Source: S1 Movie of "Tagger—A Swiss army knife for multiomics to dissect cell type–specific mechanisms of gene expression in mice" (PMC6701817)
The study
The authors built a knock-in mouse line, Tagger, that expresses four tagged proteins from one transgene once recombinases switch it on, so that nuclei and several classes of RNA can be collected from chosen cell types. One of the four is RFP-NLS, the red fluorescent protein mKate2 directed to the nucleus by three nuclear localization signals.

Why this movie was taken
To watch RFP-NLS in living, damaged tissue. An anaesthetised Tagger mouse (the driver used is not stated) was imaged by two-photon microscopy through a cranial window over the somatosensory cortex. Single panel, greyscale; the signal is RFP-NLS fluorescence. A laser lesion about 50 µm across was made at 180 µm depth by focusing the full-power beam on one pixel for 2 s. The matching still figure uses projections of two sections 3 µm apart at that depth; the movie is probably the same. The first frame is labelled "before lesion", the last "240 min."; intervals were 5 min for 1 h, 10 min for 2 h, then 20 min for 1 h. Scale bar 50 µm.

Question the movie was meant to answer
What happens, if anything, to RFP-NLS fluorescence in nuclei at different distances from a laser lesion over four hours?

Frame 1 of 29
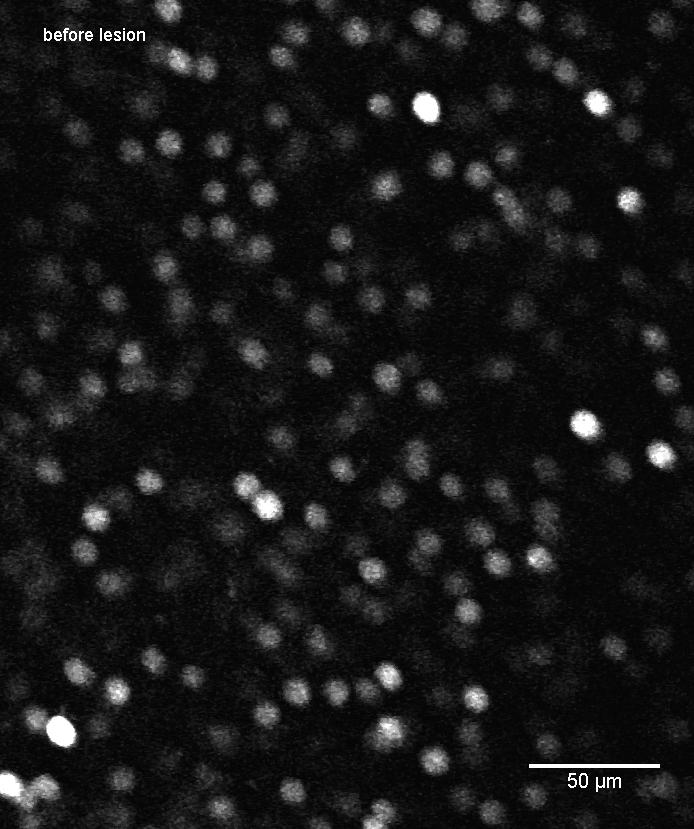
These are living cells of the mouse somatosensory cortex, 180 µm down, probably in upper layer 2/3. Recombined cells make RFP-NLS, whose localization signals are bound by importins and carried through the nuclear pores. mKate2 is small enough to leak back slowly, so its concentration in the nucleus should depend on continued import, which needs the Ran gradient and cellular energy, as well as on an intact nuclear envelope and continued synthesis. The lesion will test how that balance holds in cells that are destroyed, injured or merely nearby: loss could mean rupture, leakage, failed import, degradation or quenching.

Before injury, the tissue looks intact. Labelled nuclei are spread across the whole field as compact, mostly round bodies about 10 µm wide, with little signal between them, so the reporter is well confined and cell bodies and processes stay dark. Their size would suit neurons, but with the driver unknown, glia cannot be excluded. A few nuclei are far brighter than the rest, probably through higher expression or a different cell type, while many of the faint, blurred ones probably lie partly outside the optical section. The dark gaps presumably hold neuropil, vessels and unlabelled cells. No region is yet depleted, giving a baseline for each nucleus.

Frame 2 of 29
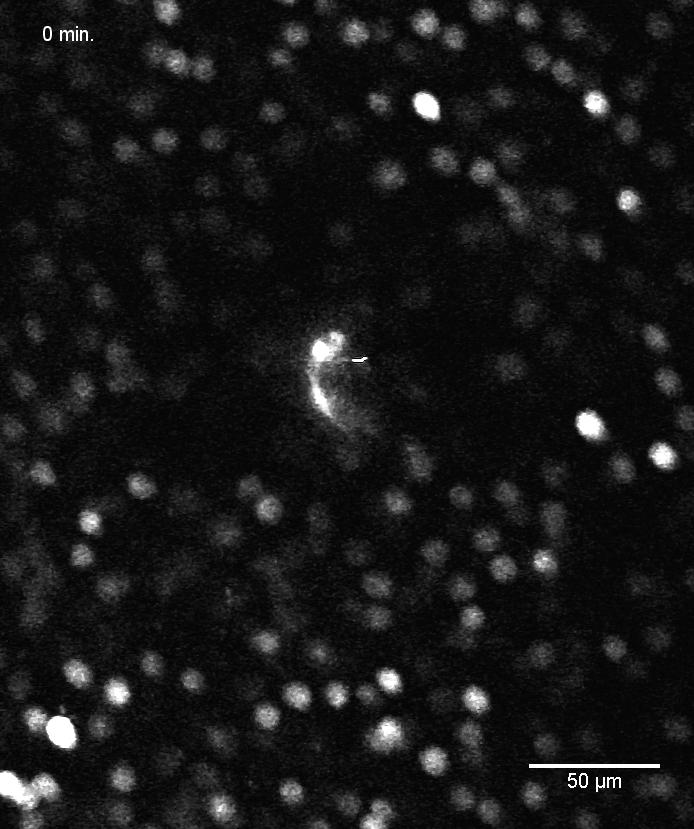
The laser has destroyed the cells at the focus and forced the surrounding tissue outward. Nearly all nuclei within about 40 µm have lost their RFP-NLS signal, and a ring beyond them has dimmed without vanishing. The dimming is lopsided: above and up-left of the lesion, nuclei 60–100 µm away keep only about 20–70% of their signal, whereas those at similar distances below and to the right are less affected. The bright pair below left has also faded, the upper one more. Nuclei beyond about 110 µm are nearly unchanged, so the loss is local.

So fast a loss at the core fits rupture, heat denaturation or bleaching better than a slow failure of import. Surviving nuclei have shifted about 2–4 µm away from the lesion, probably pushed by a vapour bubble or rapid swelling. Such movement could also carry nuclei out of the thin section, and damaged tissue above could block light, so dimming alone does not yet prove that RFP leaked out.

The intense arc, about 35 µm long, matches no earlier nucleus and lies within about 5 µm of the point from which the tissue has spread. It is therefore at the centre of the depleted zone, probably autofluorescent, heat-coagulated tissue beside the laser focus rather than RFP.

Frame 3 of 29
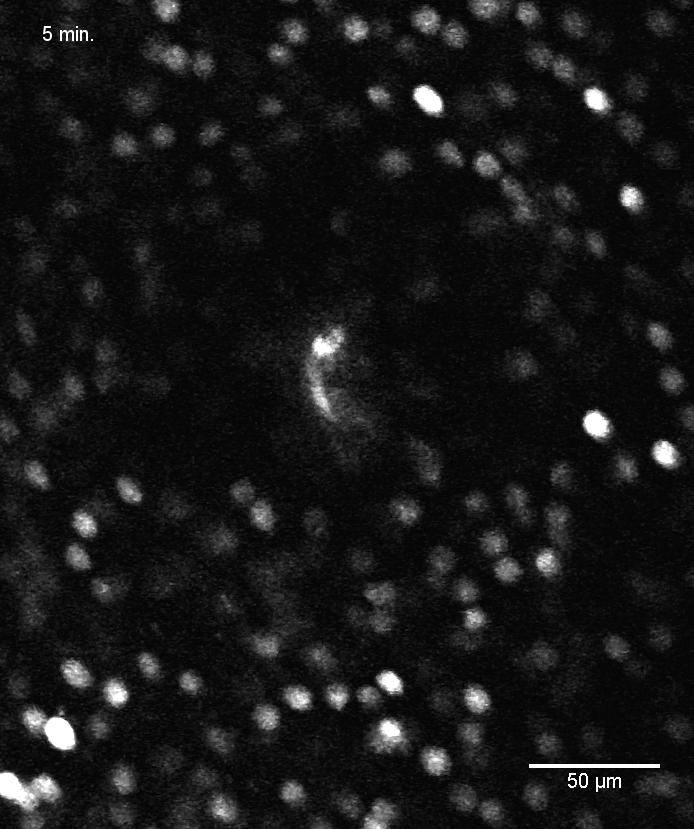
The tissue around the lesion is still expanding, so the injury has moved from the instant laser damage into a slower swelling phase. Surviving nuclei on all sides have moved outward, by about 4–5 µm at 60–90 µm from the centre but far less toward the lower edge of the field. A brief cavitation bubble would not keep pushing for minutes, which favours the swelling suggested earlier. Probably, injured cells that have lost ATP and membrane integrity are taking up ions and water, and plasma may be leaking from damaged vessels.

Several displaced nuclei have become oval, with their long axes running around the lesion, as expected if they are squeezed radially and stretched along the ring.

RFP-NLS has not returned to the core. Further out, brightness changes are small and mixed, some nuclei sharpening while others fade, so movement through the thin section remains a likely cause and no clear spread of RFP loss is evident. The coagulated arc stays put but dims slightly.

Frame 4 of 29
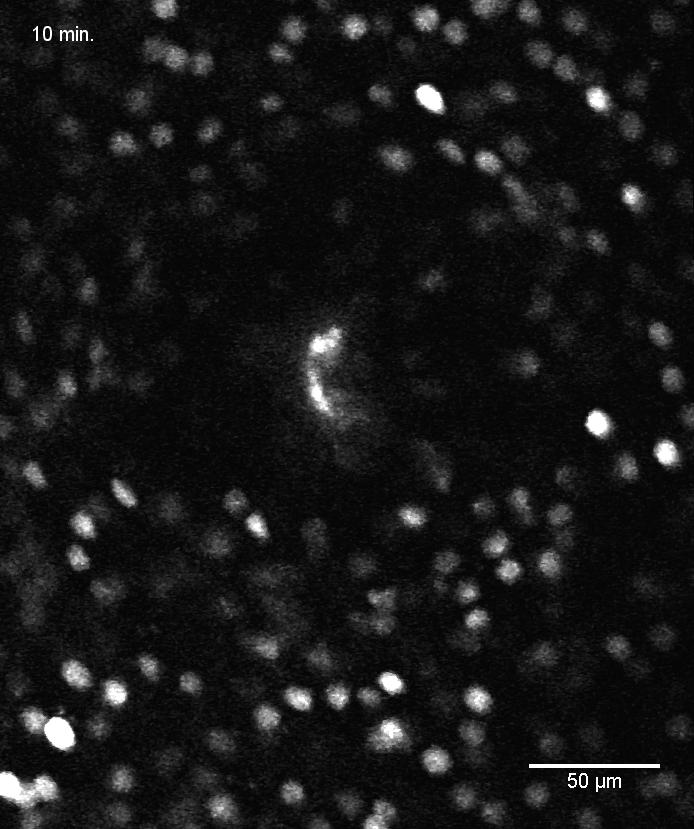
The tissue around the lesion is still swelling, but more slowly. Nuclei 40–65 µm from the centre have moved outward by about 3–4 µm, while many near 80–100 µm have moved only 1–3 µm and those at the field's edges hardly at all. The tissue between is therefore being compressed, as expected if water keeps entering injured cells around the core.

Several nuclei just below the lesion now look smaller, sharper and brighter, and more flattened around it. Compression or water loss could concentrate their RFP-NLS, and early chromatin condensation could shrink them too, but drift into the section would look similar. Whichever applies, these nuclei still retain the reporter, so their envelopes are probably largely intact. One closer, faint nucleus has become a ragged streak, possibly from envelope damage or deformation.

The core remains empty and RFP loss has not clearly spread. The arc has brightened again, so its earlier dimming was not a trend.

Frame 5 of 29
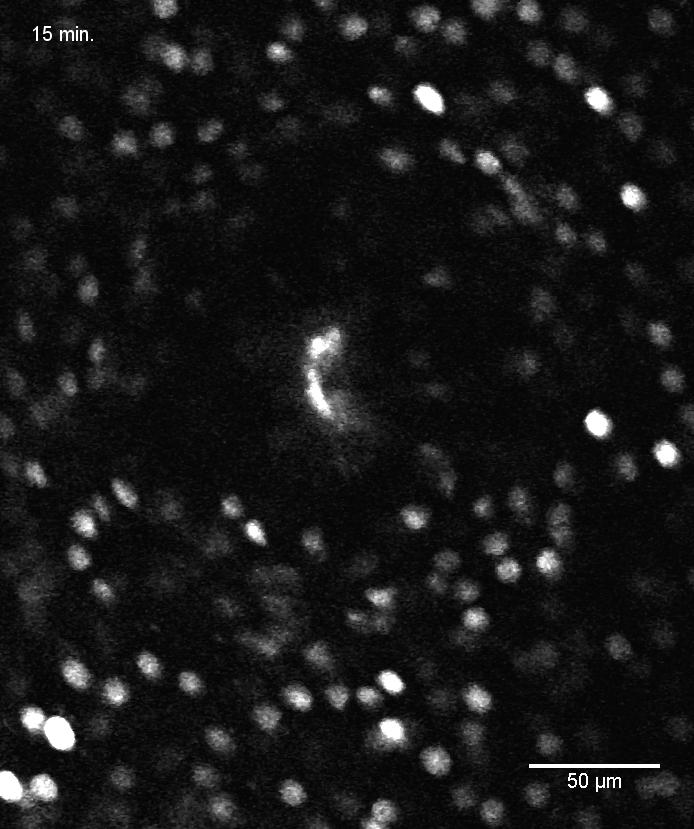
The swelling is slowing, and the dimmed border is regaining RFP-NLS signal. Nuclei just below and to the left of the lesion, roughly 60–70 µm from its centre, have moved outward by another 2–2.5 µm, but most others by 1 µm or less. The injured cells may be nearing osmotic balance, or the compressed tissue may now resist further expansion.

In these five minutes nuclei out to about 115 µm have brightened by some 15–25% relative to distant ones. That is too fast for much new synthesis, so it probably reflects return into the section or a clearer light path, and part of the first dimming was not loss of reporter. The border nuclei have also become about a third smaller in area than before injury, while distant nuclei have hardly changed size. A shift of the whole section would not be so local, so compression or condensation is a better explanation, although local tilting cannot be excluded.

Two small, faint bodies now stand out about 35–40 µm to the right of the lesion. One continues a nucleus that lost about three-quarters of its peak brightness at the injury, so some cells inside the depleted zone keep a trace of signal. The ragged streak now looks more like two adjoining bodies, which makes it weak evidence for envelope damage. No front of loss is advancing.

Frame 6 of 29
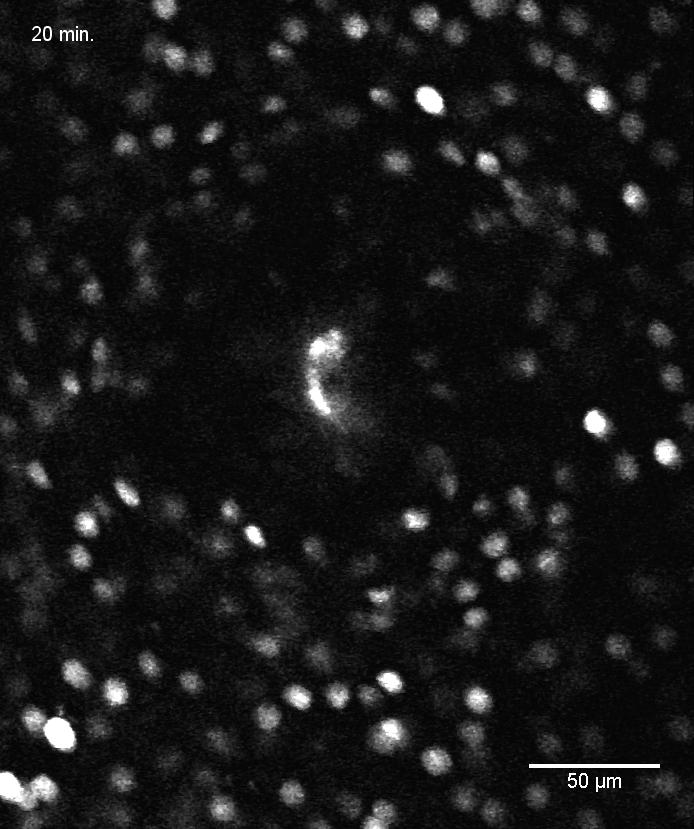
The outward push now persists only beside the core. The two faint bodies right of the lesion have moved outward by about 2–3 µm and nuclei just below it by another 1–1.5 µm, while those 70–115 µm away have slipped back by about 0.5 µm and distant ones have hardly moved. Injured cells are therefore probably still taking up some water at the core, and the tissue outside is beginning to give way or lose fluid. The slight return is too small to call recovery.

Nuclei on the left border, which had fallen to about 60% of their starting signal, relative to distant nuclei, at 5 minutes, are back near it. Those above the lesion remain at about half. Recovery this quick and this patchy suggests that much of the left-side dimming was optical or a matter of depth, while real loss is still possible above.

The closest well-labelled nuclei below and to the left remain compact and bright, and the most flattened one keeps its shape, so no wave of leakage or failed import is visible at 20 minutes. Below the lesion, part of a diffuse patch that might have been taken for leaked RFP resolves into a rounded nucleus while a neighbour blurs, which favours movement through the thin section there. The core holds no other identifiable nuclei.

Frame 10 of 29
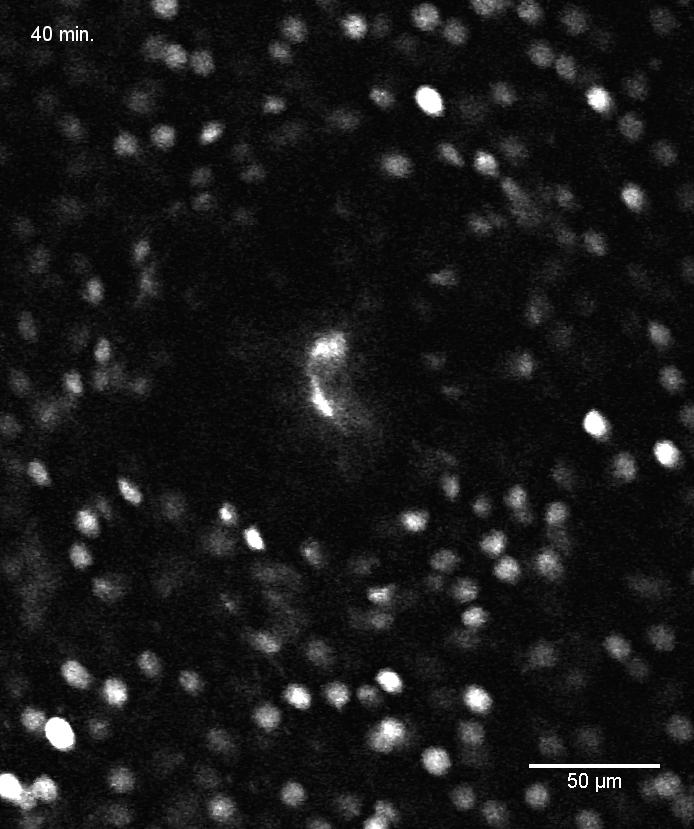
Close to the lesion the tissue is still expanding slowly, while farther out it has relaxed a little. The two faint nuclei to the right of the lesion have moved another 3–3.5 µm outward, decelerating, while nuclei about 70–110 µm away have slipped back by roughly 0.5 µm on average. The tissue between is therefore being squeezed, probably because core cells still gain water while the surroundings yield or lose some fluid. Consistent with that, nuclei 80–100 µm away have shrunk to about three-quarters of their starting area, while those beyond 115 µm have not shrunk further.

Below right, about 50 µm from the lesion, a faint body rounded up with a paler centre by 25 minutes and faded into haze by 30–35 minutes, while the small nucleus touching it stayed sharp. That fits nuclear swelling followed by RFP-NLS leakage in an injured cell: in poorly perfused, hypoxic brain, neuronal nuclei swell within minutes and their chromatin moves to the rim, giving a ring-like look (PMC6170374). A local tilt out of the section could mimic it.

The rebound in brightness has levelled off, with nuclei above the lesion still at about half. Other border nuclei remain compact, so loss is scattered rather than an advancing front.

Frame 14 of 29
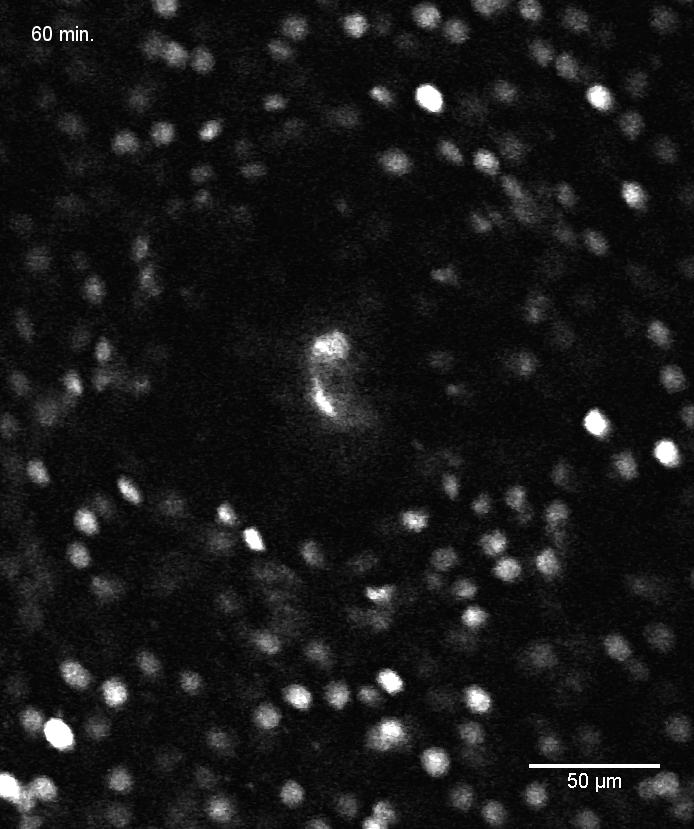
The tissue has reached a near-steady state, with slow swelling persisting only beside the lesion. The two faint nuclei to its right have moved outward by only about 0.5–2 µm in 20 minutes, against 3 µm or more in the previous 20. Elsewhere most nuclei have moved by less than 0.5 µm once a slight drift of the whole field is allowed for, so the outer relaxation has not continued.

One of the two faint nuclei now looks smaller and rounder. Condensation is possible, but a slight change of depth would look the same.

The closest bright nuclei, about 60–70 µm below the lesion, still hold compact RFP-NLS, as does the more flattened one slightly farther out. Ran-dependent transport is generally impaired in stressed cells (PMC9857240), and a protein this small should then slowly escape through the pores. Retention for an hour therefore suggests that these cells probably still have intact envelopes and working import, although binding inside condensed chromatin could also slow escape. The core has not regained RFP, and no front of loss has appeared.

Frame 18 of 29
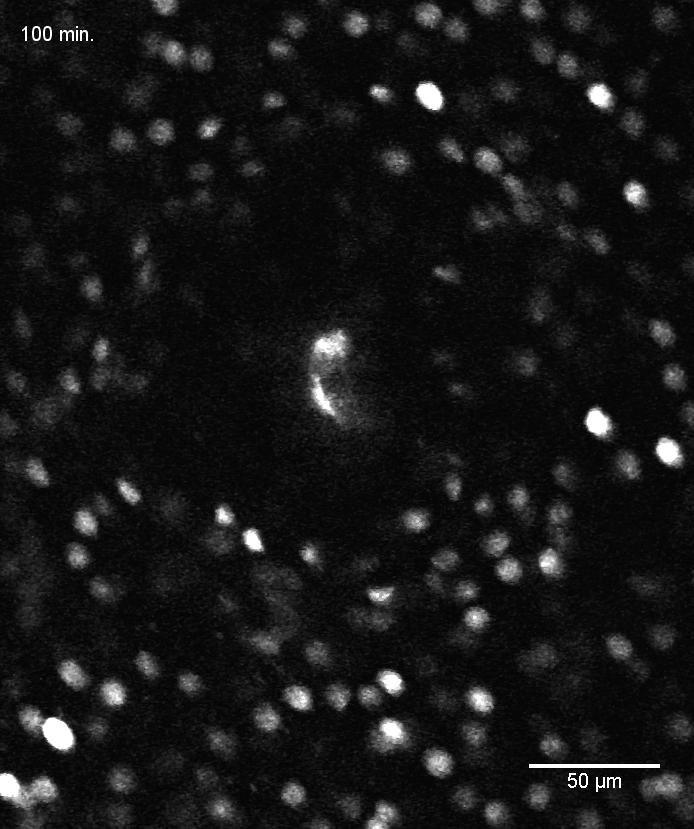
The tissue is holding its new arrangement, with only a slow residual expansion. The two faint nuclei right of the lesion have moved outward by just 1–2 µm in 40 minutes, and most others by less than 1 µm. Injured cells near the core have therefore probably almost stopped gaining water.

The bright nuclei below the lesion remain compact, so RFP-NLS loss is still not spreading at 100 minutes. Nearby, one nucleus alternated between compact and diffuse, as expected if it moves slightly in depth, not if it irreversibly loses reporter. Of the two faint nuclei, the lower remains a small, sharp spot, so its condensation is still possible, while the upper one is a little dimmer.

No labelled nucleus has moved into the core. In laser-induced cortical microhaemorrhages, microglia out to about 200 µm direct processes toward the injury within 1.5 hours (PMC3197572), while migration of cell bodies toward laser lesions has been followed over days (PMC13476746). A nuclear reporter could not show such processes.

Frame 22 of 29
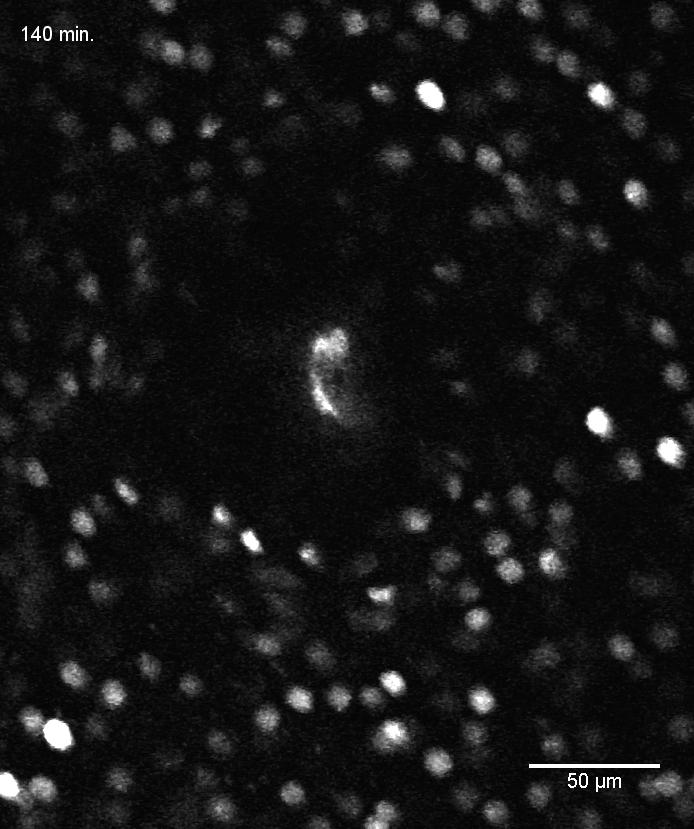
The damaged tissue remains close to mechanical equilibrium. Most nuclei have moved outward by less than 1 µm in 40 minutes, including the two faint ones right of the lesion. The core is therefore barely expanding, but neither has it contracted, so the swelling has not visibly resolved by 140 minutes.

The compact nuclei bordering the lesion below still retain RFP-NLS, and the flattened one has not rounded up. Persistent confinement makes a delayed, spreading failure of their envelopes or nuclear import less likely, although slow loss balanced by new synthesis cannot be excluded.

Nuclei across the field are about 10% dimmer than at 100 minutes, including those more than 115 µm away, so the fading on the left side is largely shared and probably comes from depth or light reaching the section. The upper of the two faint nuclei has faded more, by nearly a third, and become diffuse while the lower stayed sharp, which could be slow reporter loss in one injured cell. One nucleus about 130 µm below the lesion lost its sharp bright centre, but it overlaps another nucleus in depth and its neighbours are stable, so drift explains this better. No labelled nuclei have entered the core.

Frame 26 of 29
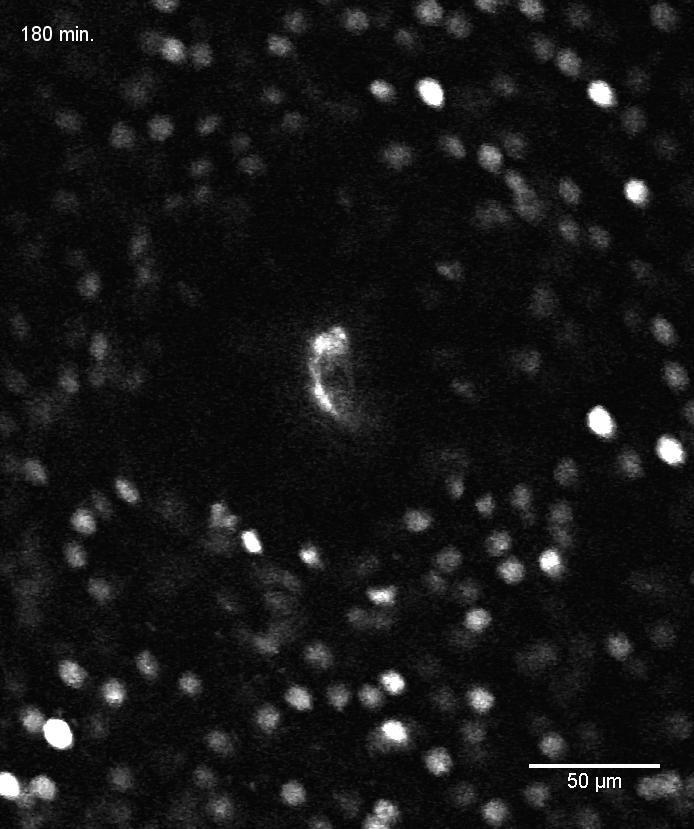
The tissue has settled mechanically: most nuclei have moved by 1 µm or less over these 40 minutes, including the faint ones right of the lesion. The swollen core has not visibly shrunk, so fluid clearance and tissue contraction, if under way, are too slow to see by 180 minutes.

One border nucleus, the upper of the bright pair about 65 µm below left of the lesion, is breaking up. After staying compact to 140 minutes it broadened from about 150–160 minutes and became ragged and clumpy by 180, doubling in area while losing about a quarter of its signal. The bright nucleus beside it, and the next one along the border, kept their size and signal, so a shift of the section would have to be very local. Late fragmentation or envelope failure in a single injured cell is the better explanation, probably following the condensation it had shown since the first 20 minutes, though an overlapping nucleus cannot be fully excluded.

It is not evidence of a spreading front, because the other compact border nuclei, including the flattened one, still confine RFP-NLS. The nucleus about 130 µm below the lesion has regained its sharp, bright centre, which supports drift over release of the reporter there. The core still lacks newly labelled nuclei.

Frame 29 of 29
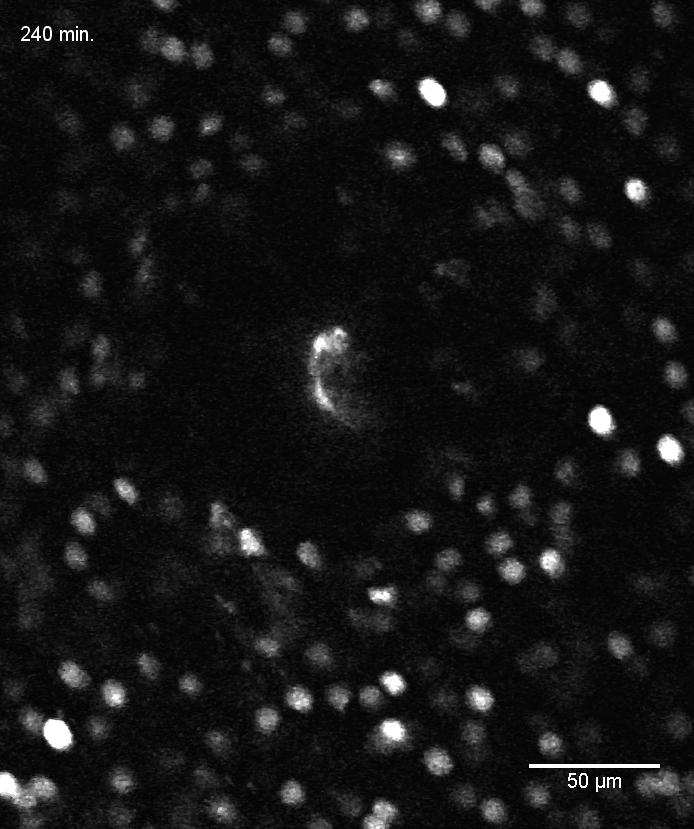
Several cells at the lesion's border are changing state, while the tissue around them stays mechanically settled, with most nuclei moving less than 1 µm. The ragged nucleus below left has lost roughly another 30% of its signal, as expected if fragments of a dying nucleus release or degrade their RFP-NLS. Two border nuclei that had stayed condensed, its bright neighbour and the next one along, broadened and became less intense after 200 minutes. They kept most of their total signal, which fits re-expansion or late swelling better than leakage, though depth could contribute. A faint nucleus about 65 µm above right also spread progressively into a ragged haze. About a quarter of tracked nuclei near the lesion broadened clearly in this hour, against only 2 of 51 beyond 115 µm, so drift alone is unlikely to explain it. My view of the border nuclei as stably compact therefore needs qualifying, although the flattened one remains bright.

Over four hours, nuclei within about 40 µm lost most or all RFP-NLS almost at once, border nuclei dimmed, partly rebounded and then diverged, and most beyond about 100 µm kept it confined. No advancing front appeared, so any late damage seems confined to individual cells near the lesion.

